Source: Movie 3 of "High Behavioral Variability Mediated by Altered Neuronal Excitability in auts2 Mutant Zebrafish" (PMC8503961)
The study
The authors made zebrafish carrying a TALEN-induced mutation in auts2a, the main homolog of the human autism-associated gene AUTS2, and examined escape behaviour and the Mauthner neuron, the giant hindbrain cell that triggers fast escapes.

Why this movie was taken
It belongs to the experiments recording Mauthner calcium activity during otic vesicle stimulation in wild-type and mutant larvae. This one is a mutant, as labelled. The larva (6-8 days old) is restrained in agarose. One Mauthner neuron was backfilled from the spinal cord with Oregon Green BAPTA-1 dextran, a calcium indicator that brightens when calcium rises. A bipolar electrode at the otic vesicle gives an electric shock (40 µA, 1 ms); the moment of the shock is not marked in the two frames seen. Single panel, pseudocolour intensity with an unnumbered colour bar, apparently blue low to white high. Imaging was at 35-51 frames per second; the printed clock runs from 0 to 4 s. No scale bar seen.

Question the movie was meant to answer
How, if at all, does calcium signal in this mutant's Mauthner neuron change over the recording around the stimulus?

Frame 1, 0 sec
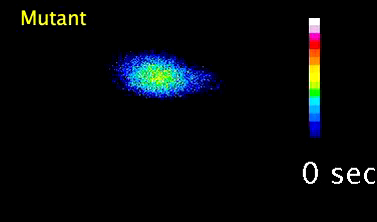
The Mauthner cell is one of a pair of giant hindbrain neurons that turn a sudden sound or touch into an escape. In larval zebrafish generally, hair cells in the otic vesicle excite eighth-nerve afferents, which drive the Mauthner lateral dendrite through mixed electrical and chemical synapses. If depolarisation outruns inhibition, the cell usually fires a single spike; its axon crosses the midline and excites motor neurons along the opposite trunk, bending the body away from the threat. A spike opens voltage-gated calcium channels, and the calcium that enters binds Oregon Green BAPTA-1, so a somatic flash reports firing. Shocking the otic vesicle tests whether this auts2a mutant's sensory input can still bring the cell to threshold.

Here the neuron is probably at rest. The indicator fills a large oval soma that narrows at one end into what is likely the base of a process, perhaps the lateral dendrite, and its signal reaches only the middle of the scale. The brighter centre probably reflects the thicker cell body, with more dye in the light path, rather than a local calcium rise. Because dye loading also sets brightness, this frame gives no absolute calcium level; it serves as the provisional baseline for later changes.

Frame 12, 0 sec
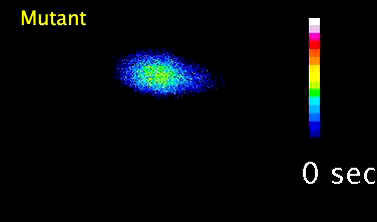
The Mauthner neuron stays at rest: the Oregon Green BAPTA-1 signal across the soma and the tapering process shows no abrupt rise. The speckle changes from frame to frame, and the whole soma also wanders by a few per cent, probably through slow changes in focus or illumination rather than photon noise alone. This stretch spans a little over a quarter of a second. In the wild-type recording from the same study, the somatic signal roughly doubles within about 0.1 second of its response and then decays over seconds, so a spike of that kind here would have been caught.

The lack of any jump supports the earlier reading of this level as baseline, with calcium entry and leak balanced by pumps and buffers. A quiet cell is expected before stimulation, since Mauthner neurons have a strongly negative resting potential, about -85 mV in larvae (PMC5659376), and low input resistance, and seldom fire unprompted. Because the shock is unmarked, this silence cannot yet be read as a failed response in the mutant.

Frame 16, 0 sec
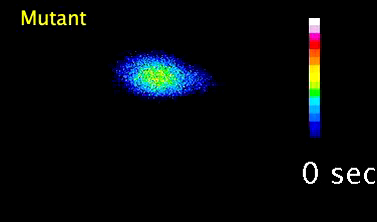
The Mauthner neuron is still at its resting calcium level, with no sign of a spike over these four frames, about 80 to 115 milliseconds at the stated rate. The Oregon Green BAPTA-1 signal in the soma stays mid-scale, and the few brighter points at its centre change from frame to frame without building up or spreading into the tapering process. The whole cell shifts very slightly without brightening, which suggests small tissue movement rather than calcium entry.

A flat trace argues against firing but does not show that the cell receives no input. The calcium channels that dominate spike-evoked entry generally need strong depolarisation, so subthreshold eighth-nerve excitation, or excitation cancelled by inhibition, could pass with little or no somatic signal. The mutant's response to the shock therefore remains untested by what has been seen so far.

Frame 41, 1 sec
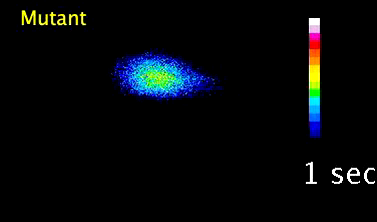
The Mauthner neuron stays at rest as the clock reaches 1 second. Oregon Green BAPTA-1 in the soma swells gently by a few per cent and sinks back over this stretch of about 0.6 second, without a jump. A typical spike transient, with its steep onset and slow decay, should have stood out, so the cell probably did not fire. The swell more likely reflects slow focus or illumination drift, and it shows how small a later change would have to be before it could not be trusted.

The brighter centre keeps its place for most of a second, which supports the earlier view that it reflects cell thickness and dye rather than a passing local calcium rise. The baseline also bears on the cell's condition: backfilling from the spinal cord usually injures the axon, and a failing neuron might gain calcium steadily. No sustained climb appears, so clearance is probably keeping pace with entry, although dye brightness alone cannot show that resting calcium is normal. With no shock marked, this is still best treated as baseline, not as a mutant response or failure.

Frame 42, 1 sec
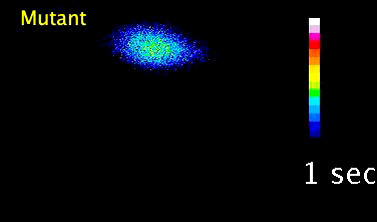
The otic shock has probably just been delivered, and this mutant's Mauthner neuron does not flash. The hindbrain jolts, carrying the soma and tapering process together by most of the soma's short width within one frame, about 25 milliseconds. In the wild-type recording from the same study a jolt of similar size begins at the same point after the clock turns to 1 second, and there the Mauthner soma is already about half brighter in that frame. The shared timing makes the shock a much likelier cause than a chance movement.

Here the Oregon Green BAPTA-1 signal instead falls by roughly an eighth in the soma. Motion blur or a shift in focus probably explains the dimming, since calcium does not leave a cell this fast, and it could hide a small rise but not one of wild-type size. The jolt itself does not require this cell: the current may have driven muscle or motor nerves directly, or the opposite Mauthner cell or its segmental homologs may have acted. Longer-latency startles in larvae are attributed to such homologous circuits (PMC8019725). The coming frames must show whether a delayed rise follows.

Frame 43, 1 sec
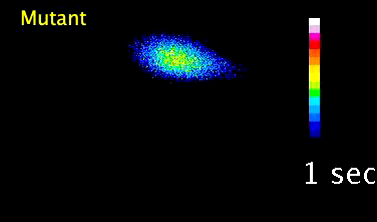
The Mauthner neuron shows no spike-like response as the tissue moves again. The soma and tapering process shift together by about half the soma's short width, mainly sideways relative to the first jolt. Oregon Green BAPTA-1 recovers from its dip to only about a twentieth above the pre-jolt level in the soma, and the process becomes easier to see. Because the brightening accompanies the displacement, it probably reflects the cell slowing and coming back toward focus, which supports the earlier view that the dimming was optical.

A small calcium rise could still be mixed in, from weak depolarisation or a delayed response. The wild-type recording sets the scale: one frame further on there, somatic signal is already more than four-fifths above baseline. It also shows that calcium bound to this dye falls over seconds, so the absence of quick decay in the mutant will not by itself separate calcium from focus. If the jolt marked the shock, the lack of a flash fits a cell that stayed below threshold, but it cannot tell weak sensory drive from strong inhibition or reduced excitability.

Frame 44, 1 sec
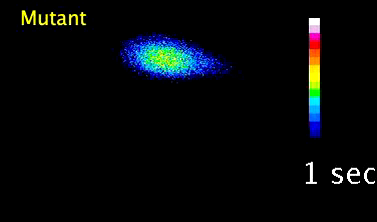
The Mauthner neuron still shows no spike-like calcium rise while the hindbrain keeps moving around it. The soma and tapering process travel together by roughly a quarter to a third of the soma's short width, so the tissue is carrying the cell, probably as muscle relaxes or the agarose-held larva recoils after the jolt.

Oregon Green BAPTA-1 in the soma dips back to about its pre-jolt level, a change no larger than the flicker. In the wild-type recording the soma at this moment, about 75 milliseconds after the last still frame, has more than doubled in brightness. The mutant cell is therefore missing the large early rise, not merely showing it late by a frame. A small subthreshold signal remains possible, and one frame is far too short to judge decay, since the wild-type signal is still climbing here.

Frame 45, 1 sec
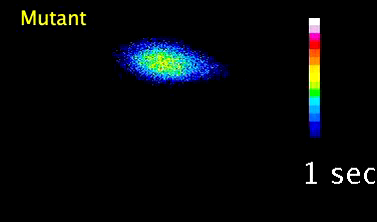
The Mauthner neuron settles after the jolt without a spike-like calcium rise. The hindbrain now carries the soma and tapering process by only about a tenth of the soma's short width, much less than before, so the tissue is probably coming to rest. Oregon Green BAPTA-1 stays just above mid-scale at the soma's centre, about a twentieth above the pre-jolt level, with a few brighter points that do not spread toward the process.

Because the cell is now moving little, defocus or blur can no longer plausibly hide a response of wild-type size. In the wild-type recording the soma at this time stands at more than twice its baseline. One frame says nothing about decay, so the slight excess here may be focus or a little calcium. On the reading that the jolt marked the shock, the mutant cell has given no large somatic response.

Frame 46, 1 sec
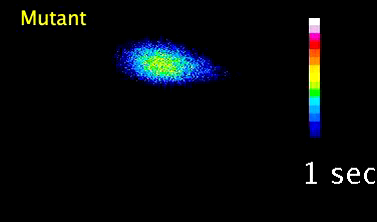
The Mauthner neuron remains without a spike-like calcium rise, and little has changed since the last note. Oregon Green BAPTA-1 stays just above mid-scale at the soma's centre, with slightly fewer of the brightest points, a difference within the flicker. The soma and tapering process drift together by less than a tenth of the soma's short width, so the hindbrain is probably still creeping back after the jolt.

This indicator binds calcium tightly, so even one spike's calcium entry would normally be expected to brighten the soma, as it apparently does in the wild-type recording, unless much of this cell's dye were already calcium-bound at rest. Headroom on the intensity scale cannot exclude that, because the scale does not show how saturated the dye is. With that reserve, the cell probably did not fire to the shock that the jolt seems to mark.

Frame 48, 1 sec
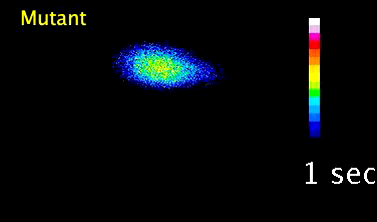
The Mauthner neuron again shows no spike-like calcium rise. Oregon Green BAPTA-1 stays just above mid-scale at the soma's centre, and the brightest points rearrange without building up or spreading into the tapering process. This interval lasts only about 40 to 60 milliseconds, so the steady signal adds little evidence against a small, slowly clearing calcium rise.

The hindbrain is still moving, carrying the soma and process together by about a tenth of the soma's short width. The displacement continues in one direction with the cell's shape preserved, which fits elastic recovery of the tissue or agarose after the jolt better than rhythmic swimming, although fast tail beats could be undersampled at this frame rate. The cell's brightness barely changes during this slow drift, so the larger signal changes around the jolt probably needed a shift in depth as well as sideways movement.

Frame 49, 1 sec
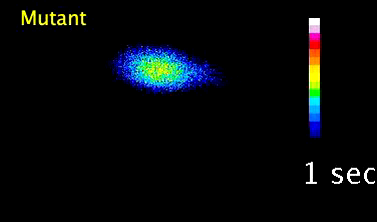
The Mauthner neuron shows no new calcium entry and remains on the same plateau. Oregon Green BAPTA-1 at the soma's centre stays just above mid-scale, and small differences there and along the tapering process are within the flicker. The hindbrain carries the whole cell by less than a tenth of the soma's short width without a clear change in brightness, so the preparation is probably still settling.

Timing now argues against a late response of normal size. In other larvae, ear-driven Mauthner spikes generally follow the stimulus within several milliseconds, less than one frame here, and in the wild-type recording somatic calcium signal starts up with the jolt and nears its maximum, a little over twice baseline, by this point about 0.2 second later. The mutant soma sits less than a tenth above its own baseline. A small slow rise or a change in focus could account for that, but a missed spike of wild-type size could not.

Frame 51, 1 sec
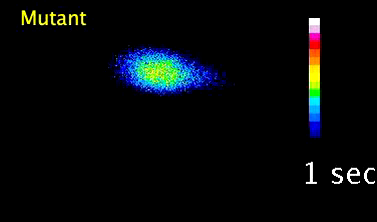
The Mauthner neuron shows no spike-like calcium rise and stays on its plateau. Oregon Green BAPTA-1 remains just above mid-scale at the soma's centre, about a tenth above the pre-jolt level across the soma and within the flicker of the last frames. The soma and tapering process still drift together by less than a tenth of the soma's short width, so the hindbrain has probably not quite come to rest.

The movement may itself have been a second stimulus. In fish generally, head movement and body contact excite vestibular, lateral-line and touch pathways, some of which reach the Mauthner cell. No large calcium signal has followed in the mutant, so neither the probable shock nor the jolt it accompanied brought this cell to a visible spike; any input was too weak or was held down by the feedforward inhibition that converges on the soma (PMC8019725). These roughly 50 milliseconds are too short to exclude a small, slowly clearing rise.

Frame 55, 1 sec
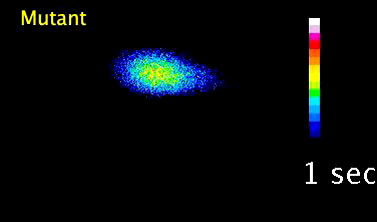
The Mauthner neuron still shows no spike-like calcium rise over these four frames, about 0.1 second. A few more points at the soma's centre reach higher on the scale by the end, but the gain is marginal, close to the flicker and without the abrupt whole-soma jump expected of a spike. The hindbrain carries the cell by less than a tenth of the soma's short width, so slight refocusing could also account for it.

The tapering process stays dim in absolute terms, but it now lies roughly a fifth above its pre-jolt level, proportionally more than the soma. In fish generally, eighth-nerve chemical synapses on the lateral dendrite use glutamate, partly through NMDA receptors that admit calcium, so sensory drive could raise dendritic calcium without a somatic spike. A change in depth or tilt that brings the process into view would look the same, and its signal does not climb and spread into the soma here. Its identity is also uncertain, so local synaptic input is possible but not shown.

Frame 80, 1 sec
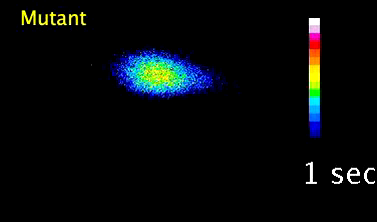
The Mauthner neuron holds its plateau for about 0.6 second, and the hindbrain around it has nearly come to rest. Oregon Green BAPTA-1 in the soma averages about an eighth above its pre-jolt level, wavering between a twentieth and a fifth above, with no abrupt rise and no spread along the tapering process. In the wild-type recording the soma stays roughly twice as bright as its baseline through this same period, so the mutant's excess is about a tenth of that response.

A flat plateau does not decide what this excess is. The wild-type signal itself loses only about a fifth of its peak by this point, because pumps and buffers clear dye-bound calcium slowly, and so small a loss would vanish in the mutant's flicker. The pattern leans toward optics: the excess is proportionally greatest in the dim margins and process and weakest at the soma's core, where the wild-type rise is largest in absolute signal. The hindbrain also makes no second jolt, whereas the wild-type larva moves again within half a second of the first jolt, perhaps swimming. The mutant cell most likely stayed below threshold.

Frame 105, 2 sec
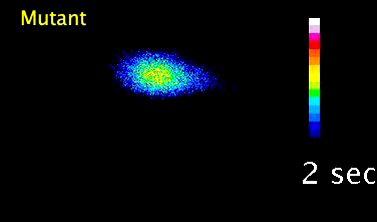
The Mauthner neuron stays quiet as the clock reaches 2 seconds, with no abrupt calcium entry across the soma. Over this stretch of about 0.6 second, Oregon Green BAPTA-1 begins about a fifth above the pre-jolt level, sags to less than a tenth, and ends about a tenth above. These slow swings resemble the drift seen before the jolt, though somewhat larger, and the tapering process stays dim while the hindbrain is almost still.

The plateau has now lasted more than a second, but that does not rule out a small calcium tail: in the wild-type recording more than half of the peak rise is still present at this time. What can be said is that any tail here is about a tenth of the wild-type size. The cell also shows no detectable spontaneous firing, so nothing suggests that the mutation makes it overactive at rest. The probable shock near 1 second has drawn no spike-like response from it.

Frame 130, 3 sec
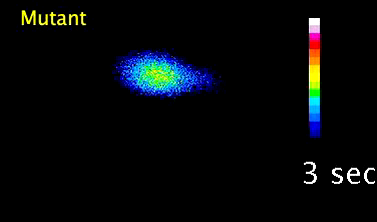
The Mauthner neuron again shows no spike: over another 0.6 second or so, no abrupt calcium entry lights up the soma or the tapering process. Oregon Green BAPTA-1 sags late in the stretch, as the soma's centre loses its highest points and the soma returns to within a few per cent of its pre-jolt level, while the cell barely moves. The fall lasts several frames, so it is more than single-frame flicker, though slow drift of similar size was present before the jolt.

A small calcium rise cleared slowly by pumps and exchangers, and prolonged by the high-affinity dye, would also sink gradually; in the wild-type recording somewhat more than a third of the peak rise remains at this time. Photobleaching or a slight focus drift would look much the same, and brightness alone cannot separate them. Any such rise would still be small, so if the jolt marked the shock, as the wild-type timing suggests, the mutant cell probably failed to fire.

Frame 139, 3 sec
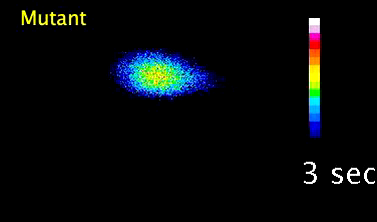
The Mauthner neuron stays below any spike-like calcium entry, and the sag in the last note has reversed. Over these nine frames, about 0.2 second, Oregon Green BAPTA-1 in the soma climbs from its pre-jolt level to roughly a tenth above it, with the last frame higher still. The climb is gradual, reaches nothing like the wild-type doubling, and comes with no movement; the tapering process stays dim.

This reversal argues that much of the sag was not calcium draining away, because clearance by pumps and exchangers should keep lowering the signal unless calcium entered again, and photobleaching would not reverse either. Nor does it fit one fixed change of focus at the jolt. Slow wandering of focus or illumination, like that seen before the jolt, accounts for it best, and it sets the limit on reading small changes: a signal within about a tenth of baseline cannot be assigned to calcium in this cell. One recording also cannot show why the cell did not fire.

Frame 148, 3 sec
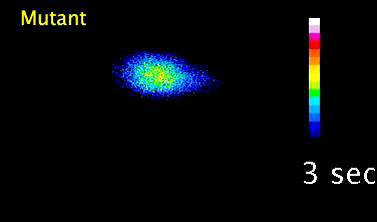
The Mauthner neuron remains quiet, with no abrupt calcium entry in the soma or tapering process over about 0.2 seconds. Oregon Green BAPTA-1 holds about a tenth above its pre-jolt level for most of the stretch, then dips in the last frames as the brighter core shrinks slightly. The dip is within the slow wander already seen, so it shows neither calcium clearance nor a change in resting level.

The wild-type recording bears on what is missing. There, some 2.6 seconds after the jolt, the soma is still about a third above baseline, the long tail of a response that began in the same frame as the jolt. The mutant cell was recorded over the same time and has no such response to trail off. With the jolt near 1 second as the likely mark of the shock, the cell probably failed to fire when its ear was stimulated, but weak eighth-nerve drive, strong inhibition and low excitability remain indistinguishable.

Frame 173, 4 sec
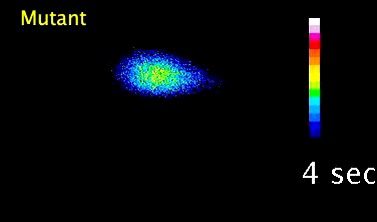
The Mauthner neuron stays silent as the clock reaches 4 seconds, with no abrupt calcium entry in the soma or tapering process over another 0.6 second or so. Oregon Green BAPTA-1 wavers a little lower than before, averaging only about a twentieth above the pre-jolt level, while the cell is almost still. The excess that followed the jolt is therefore shrinking, not holding as a plateau.

A slow return toward baseline is what a small calcium rise would do, and the wild-type tail falls over the same seconds; settling tissue, focus drift or bleaching would also do it. Either way the change is about a tenth of the wild-type response, and the mutant cell probably did not fire when its ear was stimulated. Because the cell never flashes, nothing here proves that this backfilled neuron and its dye could report a spike, although the wild-type recording shows that the method can. Driving the axon directly from the spinal cord would test that: a flash would show that the cell can fire and point toward weak ear input, strong inhibition or a raised threshold for synaptic drive.

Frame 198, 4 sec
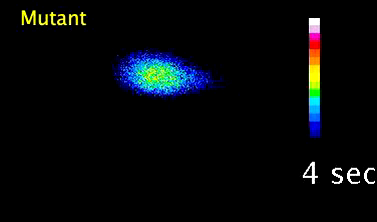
The Mauthner neuron stays silent to the end of this stretch, another 0.6 second or so with no abrupt calcium entry in the soma or tapering process. Oregon Green BAPTA-1 in the soma averages only a few per cent above the pre-jolt level, with one gentle swell, and ends at about that level while the cell is almost still.

The small excess after the jolt has thus faded over roughly three seconds. That time course permits a small, slowly cleared calcium rise as well as gradual settling of tissue and focus, so a lasting step in focus is no longer the obvious explanation. Whatever it was, no convincing calcium transient appeared, and the wild-type neuron, imaged under the same kind of stimulation, is still about a fifth above its baseline at this time after doubling at its jolt. Ear input probably did not bring the mutant cell to threshold. Attributing that to auts2a needs more cells and repeated trials, since even healthy Mauthner cells may not fire to every shock.

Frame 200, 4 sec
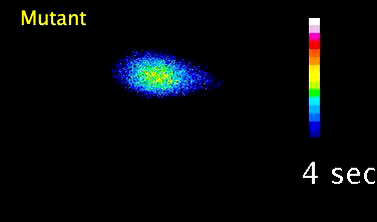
The Mauthner neuron stays quiet, with no new calcium entry over these last roughly 50 milliseconds. Oregon Green BAPTA-1 in the soma is within a few per cent of its pre-jolt level, the brightest points only rearrange, and the tapering process stays dim. So short an interval adds almost nothing.

Silence in this cell could have several origins in the mutant. In other work, AUTS2 acts in the nucleus on gene expression and in the cytoplasm on the actin cytoskeleton (PMC5447936), so its loss could plausibly alter the Mauthner cell's ion channels, its eighth-nerve synapses or the inhibition around it. The direction is not obvious: in mouse forebrain, losing Auts2 adds excitatory synapses without changing inhibitory ones (PMC7267731), which would predict more drive, not less. Somatic calcium reports mainly whether the cell fired, so it cannot choose among these. With the jolt as the likely mark of the shock, the recording fits a failure to reach threshold, but does not show its cause.

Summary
The Mauthner neuron turns sudden ear input into an escape. In larval zebrafish generally, otic hair cells excite eighth-nerve afferents onto its lateral dendrite, and if excitation outruns inhibition the cell usually fires one spike. The spike drives contralateral trunk motor neurons and opens calcium channels, so Oregon Green BAPTA-1 should flash across the soma.

Before the jolt this mutant's cell rested, its mid-scale signal wandering slowly by a few per cent. Just after the clock turned to 1 sec the hindbrain jolted, carrying the whole cell by most of the soma's short width. The somatic signal dipped by about an eighth for one frame, then settled roughly a tenth above its earlier level as the tissue recoiled. It wavered there for about two seconds and sank back to within a few per cent of baseline by the end. No spike-like transient appeared, so the cell probably stayed below threshold throughout.

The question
Calcium signal in this mutant's Mauthner neuron changes little. The wild-type recording from the same study shows what is missing: its jolt starts in the same frame, its soma more than doubles in brightness within about 0.2 second, half of that rise remains nearly 1.8 seconds after the jolt began, and about a sixth remains at the end. The mutant's excess is about a tenth as large.

The shock is unmarked, but the matching onset in both recordings makes the jolt its likely sign. On that reading the cell failed to give a spike-like response. The small excess remains unexplained: its fading permits a little slowly cleared calcium, whereas its bias toward the dim margins and process, and drift of similar kind before the jolt, point to focus or tilt. One cell of each genotype cannot establish an effect of auts2a; more cells and repeated trials are needed.

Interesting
1. The mutant larva's tissue jolted about as far as the wild type's, without a flash in this Mauthner cell. Other reticulospinal neurons, the opposite Mauthner cell or direct muscle activation by the current could have moved it. I am confident of the jolt, not its cause. Imaging both Mauthner cells and their segmental homologs, and repeating under neuromuscular block, would separate these.

2. The mutant hindbrain jolted once and recoiled smoothly, quickly at first and then over many frames. The wild-type hindbrain moved again several times within about a second of its first jolt, perhaps as swimming after an escape. The contrast is clear in these two recordings, but its meaning is a guess. Trunk video or motor nerve recording across many larvae would show whether swimming fails to follow when the Mauthner cell stays silent.

3. The backfilled cell showed no detectable spontaneous transient or sustained calcium climb, although backfilling probably injured its axon. Its calcium clearance may therefore be intact and its resting excitability not raised. Confidence is low to moderate, since this dye cannot give absolute calcium. Ratiometric imaging would measure resting calcium, and antidromic stimulation would show whether the cell and dye can report a spike.

